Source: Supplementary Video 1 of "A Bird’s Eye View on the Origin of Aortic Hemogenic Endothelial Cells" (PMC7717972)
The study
A perspective article on where the blood-forming (hemogenic) endothelial cells of the dorsal aorta come from. The authors add their own lineage tracing of hemangioblasts, precursors of endothelial and blood cells, in chick embryos.

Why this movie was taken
To follow labelled cells live in the aortic wall. A chick embryo was electroporated at stage HH3 with Hb-Cre (Cre driven by a hemangioblast enhancer) and pCAGG-LoxP-mCherry-LoxP-GFP. Electroporated cells make mCherry (red); Cre switches on GFP (green) in hemangioblasts and their progeny, though some GFP+ cells may keep mCherry. The embryo is filmed at HH11-12 in New culture. Opening frames are a brightfield stereomicroscope view of the whole embryo; then come 3D-reconstructed multiphoton stacks (10x objective) of a portion of the dorsal aorta. Anterior is left. Arrows and arrowheads are the authors' marks on chosen GFP+ cells. Scale bar 50 µm in the fluorescence view; clock in minutes at lower right; the paper gives an imaging period of 168 min.

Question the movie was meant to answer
How do GFP+ cells in the dorsal aorta behave over time, in shape and position, and do they all behave alike?

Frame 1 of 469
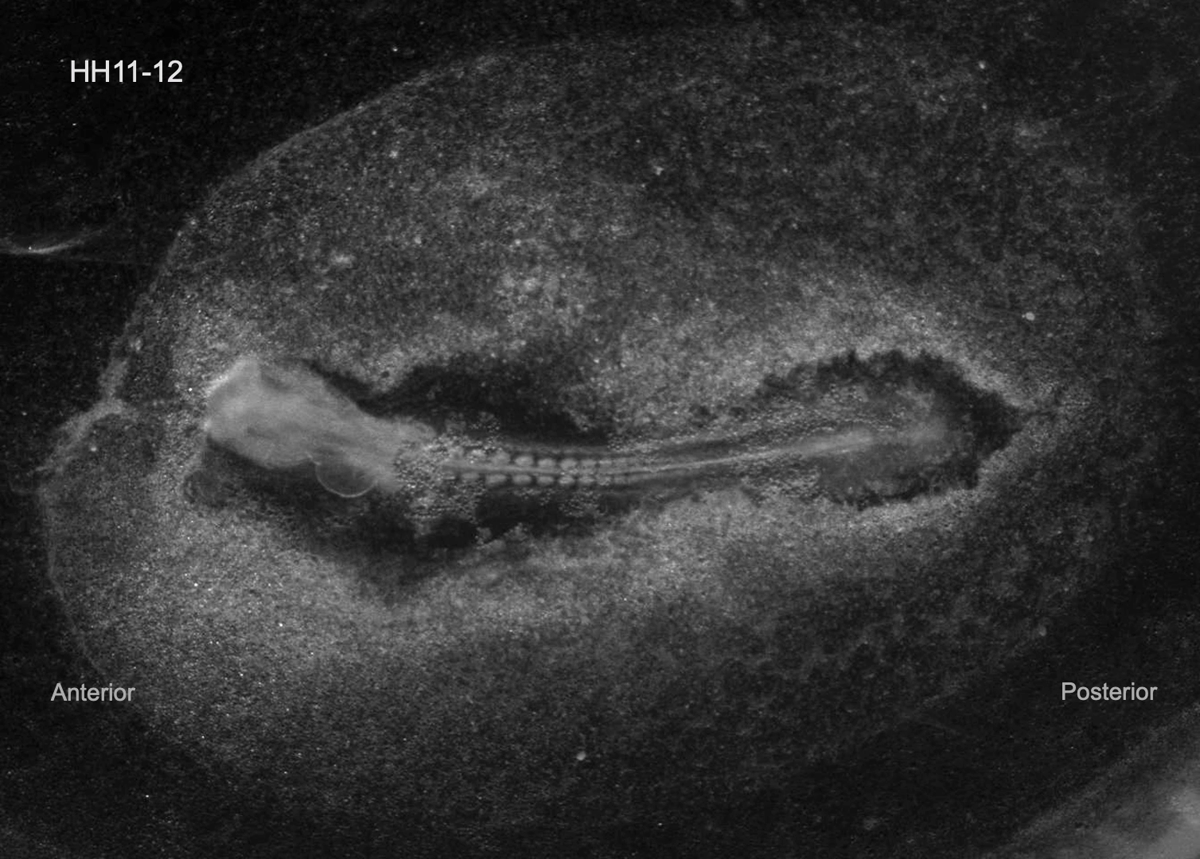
The embryo is at the stage when its blood vessels are being assembled and linked into a circulation. At HH11-12 the chick dorsal aortae are normally still paired tubes, one on each side beneath the somites, built by mesodermal angioblasts that gather, flatten and join into endothelium. Some aortic endothelial cells later become hemogenic, round up and release blood cells; where they originate is the open question. Here Hb-Cre permanently switches electroporated cells from mCherry to GFP if they, or their ancestors, used the hemangioblast enhancer. GFP therefore reports ancestry, not present blood-forming activity, and mCherry can linger after the switch.

This brightfield view shows no label yet, but it fits the stated stage: the brain and head are well formed, the heart tube bulges to one side as it loops, and paired somites flank the neural tube, giving way to unsegmented tissue toward the tail. The translucent area pellucida surrounds the trunk, with the yolk-rich extraembryonic tissue, where the first blood islands form, beyond it. The aortae are not resolved, and one still cannot show heartbeat or flow. In other chick work, beating begins around HH10 and circulation soon after, so the aortic cells are probably just meeting flow.

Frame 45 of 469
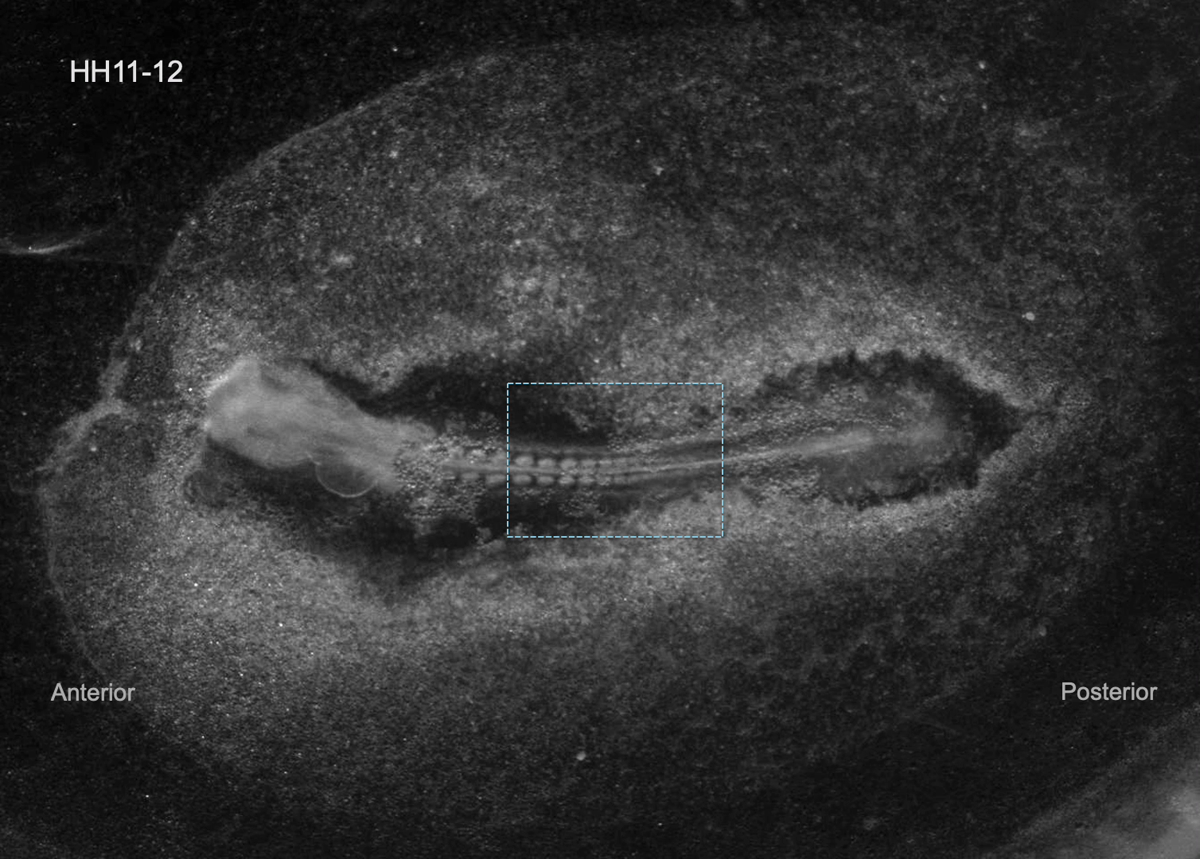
The embryo itself does not change here; the still is held while the authors mark the trunk region, presumably the one imaged next. The choice matters because the trunk matures from head to tail, and the marked stretch runs from the more recently formed somites into the presomitic mesoderm that has not yet segmented. It also takes in the lateral tissue on both sides, so both paired aortae should lie within it, although neither can be made out here.

In other avian work, aortic assembly follows the same head-to-tail order: angioblasts form a continuous tube beside the older somites, while farther back they are still a looser network being joined and remodelled. This region therefore probably holds endothelium at several steps of assembly. If the labelled cells later behave differently from one another, position along this gradient is one possible reason, alongside any true difference in lineage or fate.

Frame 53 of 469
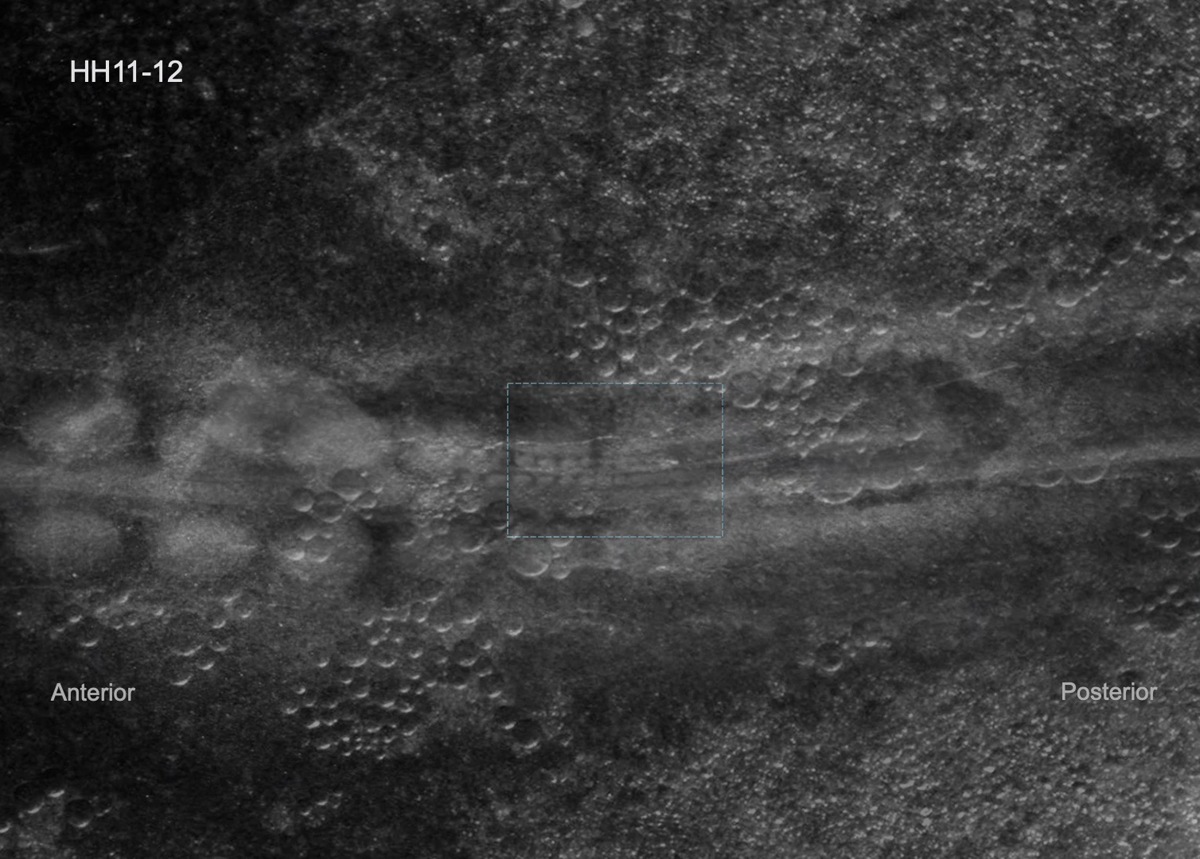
The embryo has not changed: the whole-embryo view is dissolving into a closer view of the marked trunk, so the overlapping outlines are not tissue movement. The closer view confirms that this stretch spans the segmentation front. The last few somites lie as paired rounded blocks beside the midline, and posterior to them the paraxial mesoderm is still an unsegmented band.

The round, refractile bodies scattered over and beside the axis are probably yolk spheres on or within the endoderm, not blood cells, for which they look far too large next to the somites. In New culture the embryo usually lies ventral side up, so the endoderm would face the viewer, with the aortae forming just beneath it, between endoderm and somites. That would put aortic endothelium within easy reach of multiphoton imaging, although the vessels are still not resolved and no GFP or mCherry is visible yet.

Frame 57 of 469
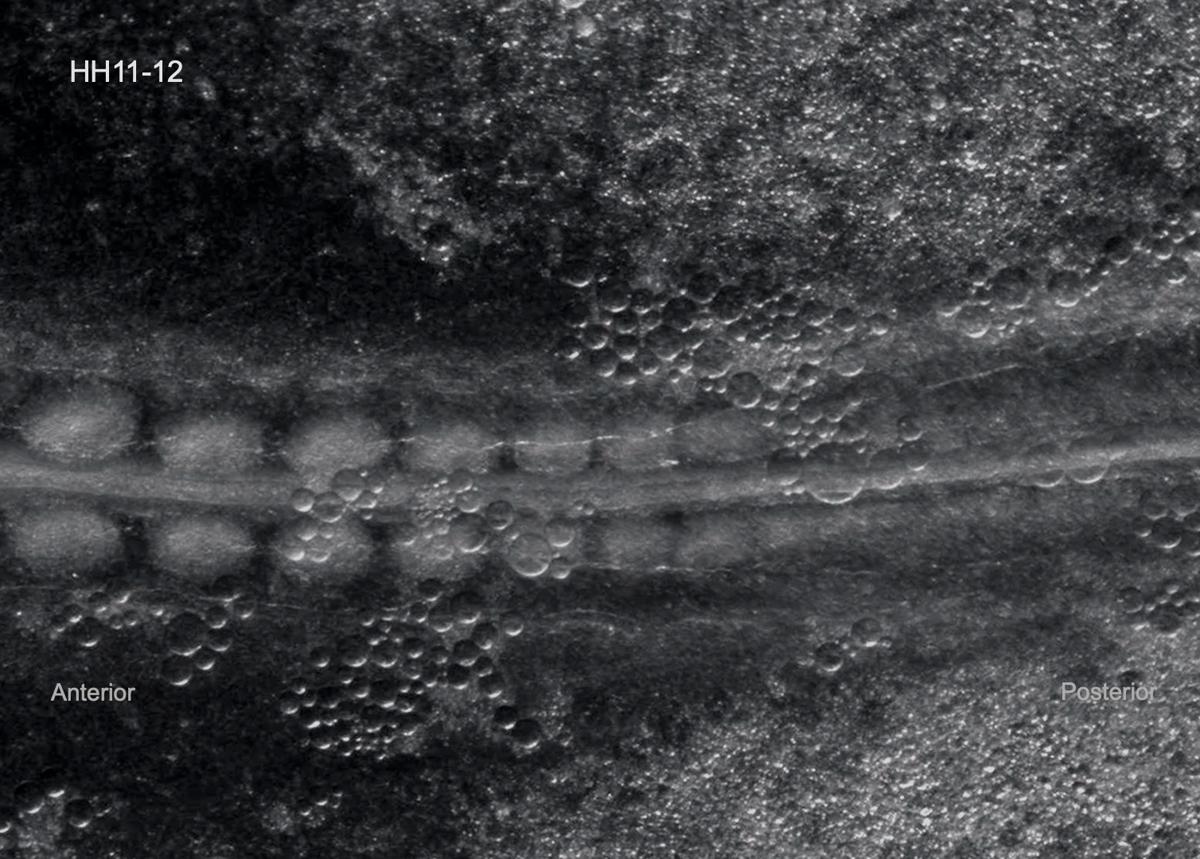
The embryo itself has not changed; the dissolve is finished, and the closer view now shows the trunk's age gradient clearly. Anterior somites are plump, well-separated blocks on each side of the neural tube and notochord. Toward the tail the clefts between them become fainter, until the paraxial mesoderm runs on as an unsegmented band. About six or seven pairs are visible. Since chick embryos add a pair roughly every 90 minutes, the tissue beside the oldest of these is probably some nine hours ahead of that at the segmentation front. By the same measure, the 168 minutes of filming cover only about two somite cycles, enough to follow cell shape changes and movement but little of the vessel's whole maturation.

Thin bright lines run lengthwise across or just lateral to the somites. They could be edges of the aortae or merely folds in the overlying endoderm; brightfield cannot tell. No labelled cells are visible yet.

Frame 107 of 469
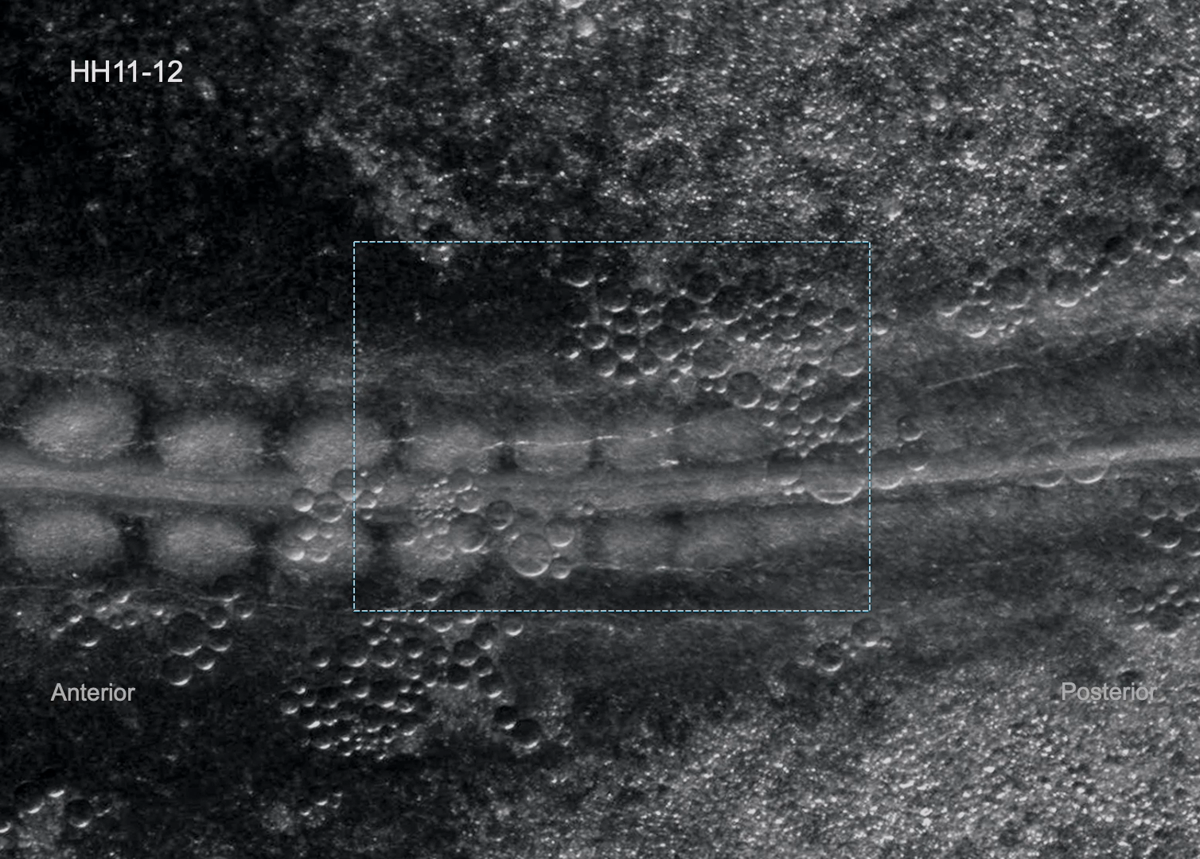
The embryo itself does not change in this still; the authors narrow the field to the youngest part of the segmented trunk. The outlined area runs from the third visible somite to just behind the segmentation front, so it holds about four complete somite pairs and a short piece of presomitic mesoderm. At roughly 90 minutes per pair, the tissue along it probably spans about six hours of development rather than the nine I estimated for the whole view. Differences among aortic cells here would therefore come from a narrower range of vessel maturity.

The area reaches well beyond the somites on one side but only just past them on the other. It should thus include one aorta with its neighbouring lateral plate and, because the aortae form beneath the somites, probably much of the other aorta too. In other avian work, splanchnic lateral plate mesoderm supplies the first aortic endothelium, including the hemogenic floor, while somite-derived endothelial cells join later. Neither labelled cells nor aortic walls are visible yet.

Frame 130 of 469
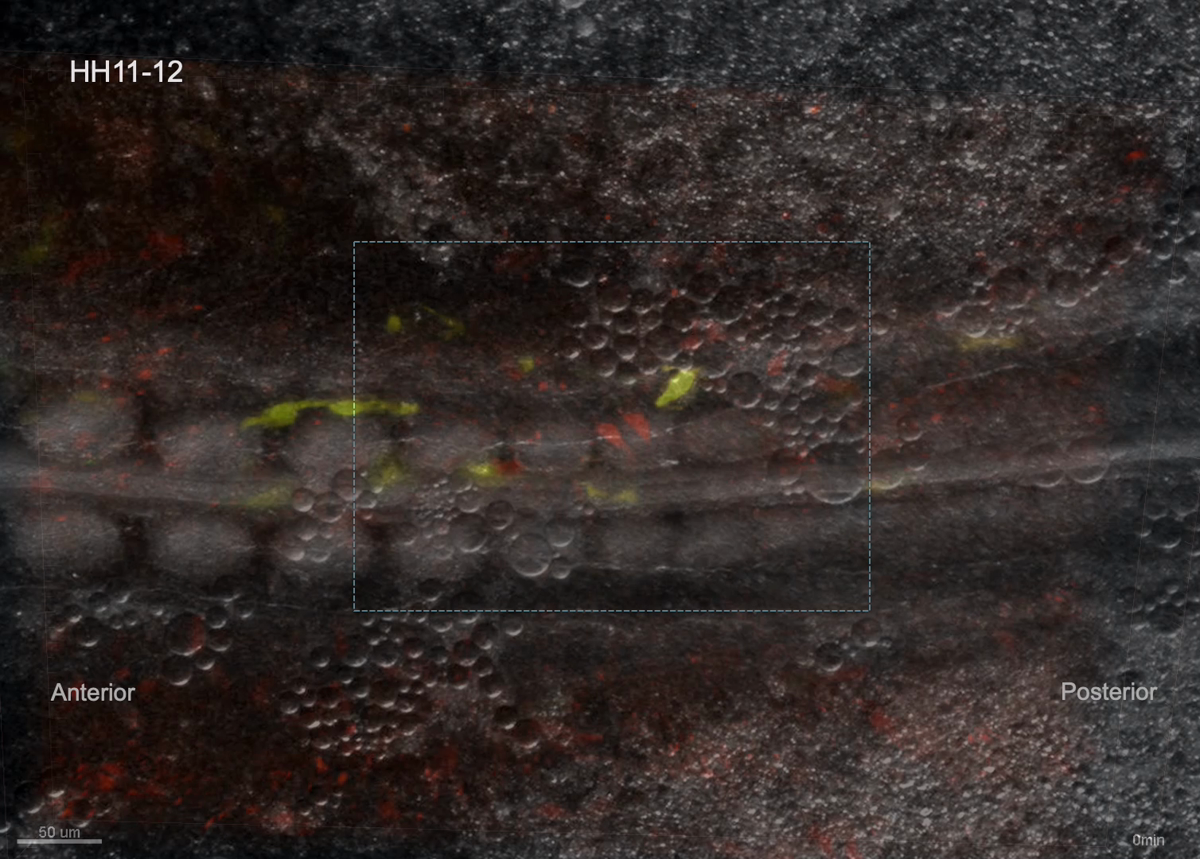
The labelled cells come into view at 0 min, mid-dissolve, so their appearance is not GFP switching on. GFP reveals that several cells here descend from hemangioblasts, and they already differ in shape. The most striking are stretched along the head-to-tail axis as a thin strand about 100 µm long with two thicker parts, probably two or more endothelial cells end to end. A second, fainter row runs roughly parallel, nearer the midline; the two rows may mark opposite sides of one aorta. Farther posterior and slightly lateral, one bright GFP+ cell is compact, perhaps not yet flattened, or rounding up.

Other cells carry only mCherry, so they were electroporated without detectable Cre switching; missing Cre plasmid could also explain some. Labelling is mosaic, so gaps do not mean absent endothelium. The fluorescence appears to be the outlined area enlarged: at its scale the underlying somites would be implausibly small, so the overlay should not be used to place cells.

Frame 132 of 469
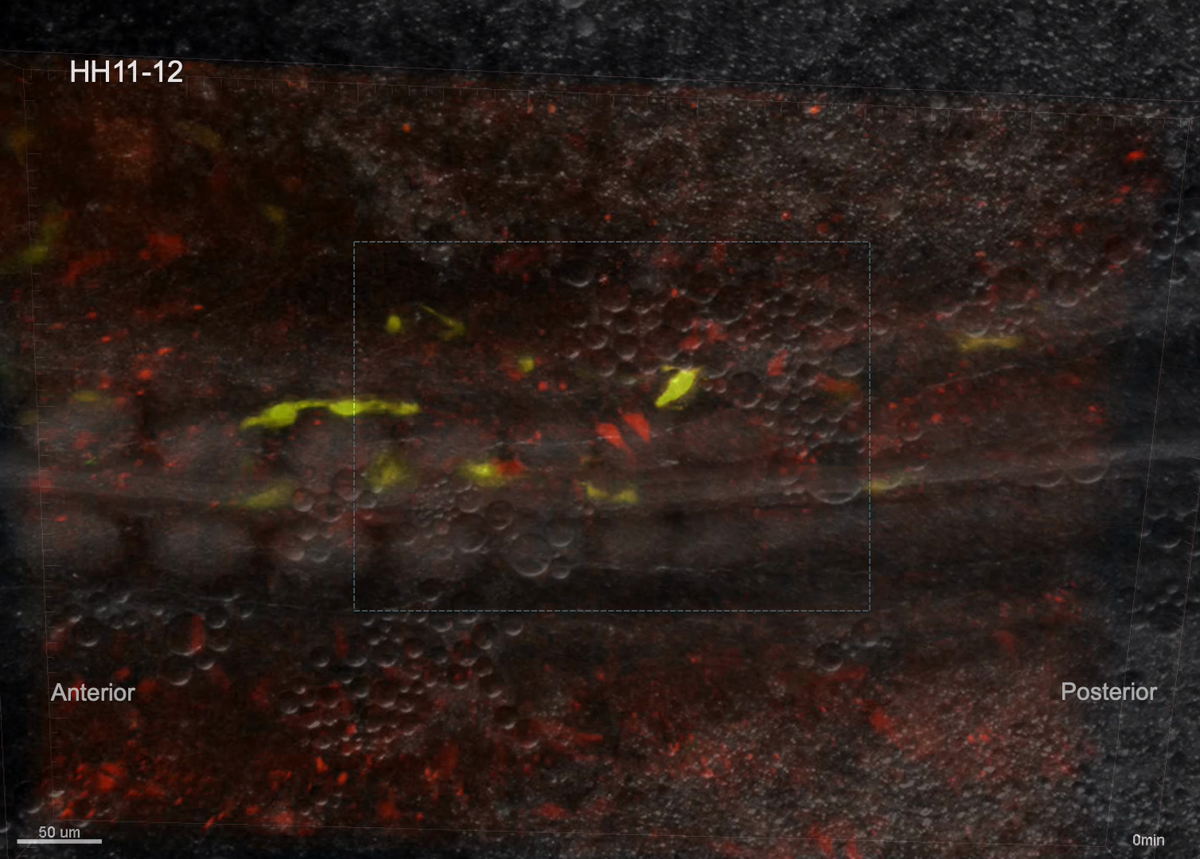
The cells have not changed: the clock still reads 0 min, and GFP and mCherry look stronger only because the brightfield overlay is fading. The clearer starting state shows GFP+ cells in a wider range of places and shapes. Lateral to the long strand lie a small rounded GFP+ cell and a thin, bent one, possibly angioblasts or capillary-like endothelium outside the main vessel. The two lengthwise rows are about 40 µm apart, a plausible width for a young aorta, though no lumen is visible.

The compact posterior cell now looks tapered and oblique, roughly 30 µm long, so I would withdraw "rounding up" as a reading; a motile or incompletely flattened cell fits better. mCherry-only cells are abundant in the tissue lateral to the axis, with GFP rare there on the far side. That suggests Cre switching was selective, although uneven delivery of the two plasmids could contribute.

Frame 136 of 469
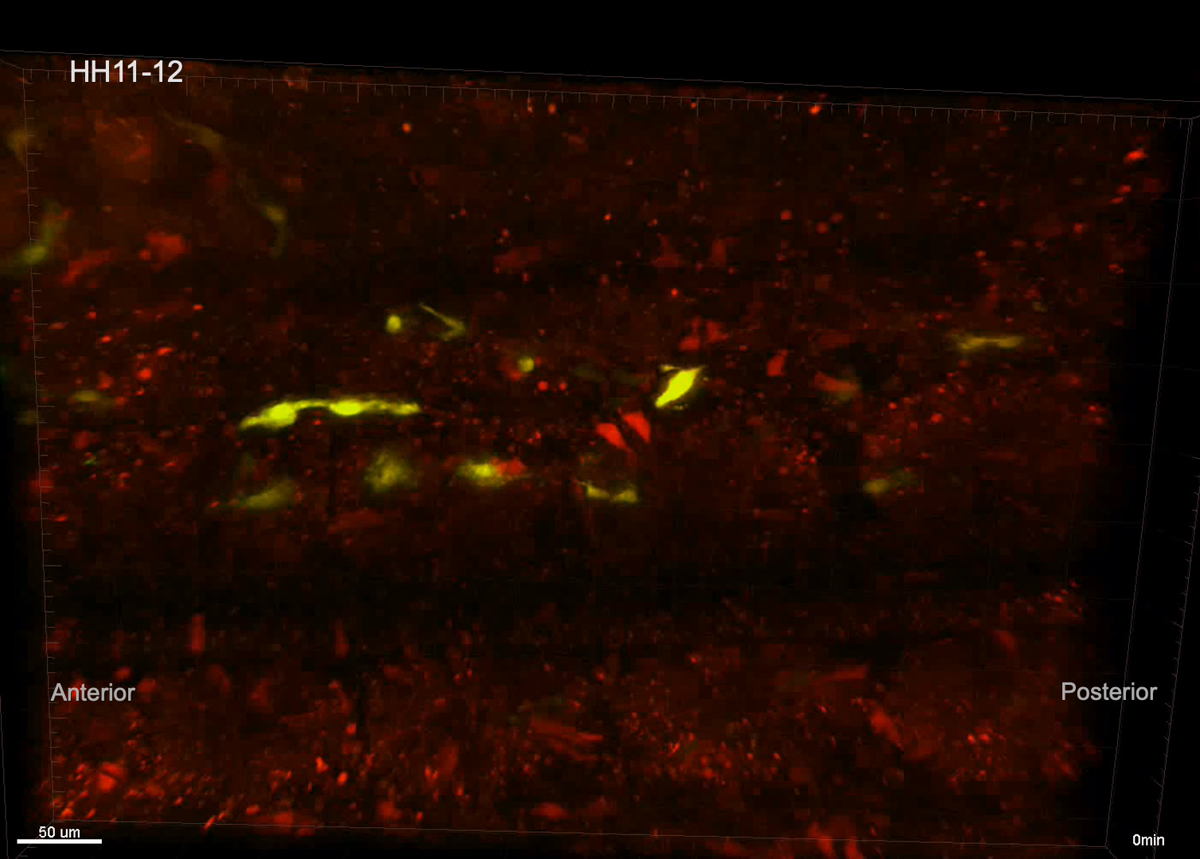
The cells have not moved or switched label: the clock still reads 0 min, and the brightfield overlay has simply gone, leaving the true starting state for the time course. GFP shows that hemangioblast descendants are not confined to the two lengthwise rows. At the anterior lateral edge, dim GFP+ cells form a thin, curved strand about 100 µm long, the sort of shape expected of endothelium in the lateral vascular network that joins the aorta, although no lumen proves it.

In the long strand, the two thicker parts are probably cell bodies around nuclei, with thin cytoplasm drawn out between and beyond them, supporting two flattened endothelial cells in series. The compact posterior cell has pointed ends, which favours a spindle-shaped cell. Cells of the medial row are more diffuse and fainter, perhaps because they lie deeper or spread flat. Many GFP+ cells also seem to retain mCherry, fitting incomplete recombination or lingering protein.

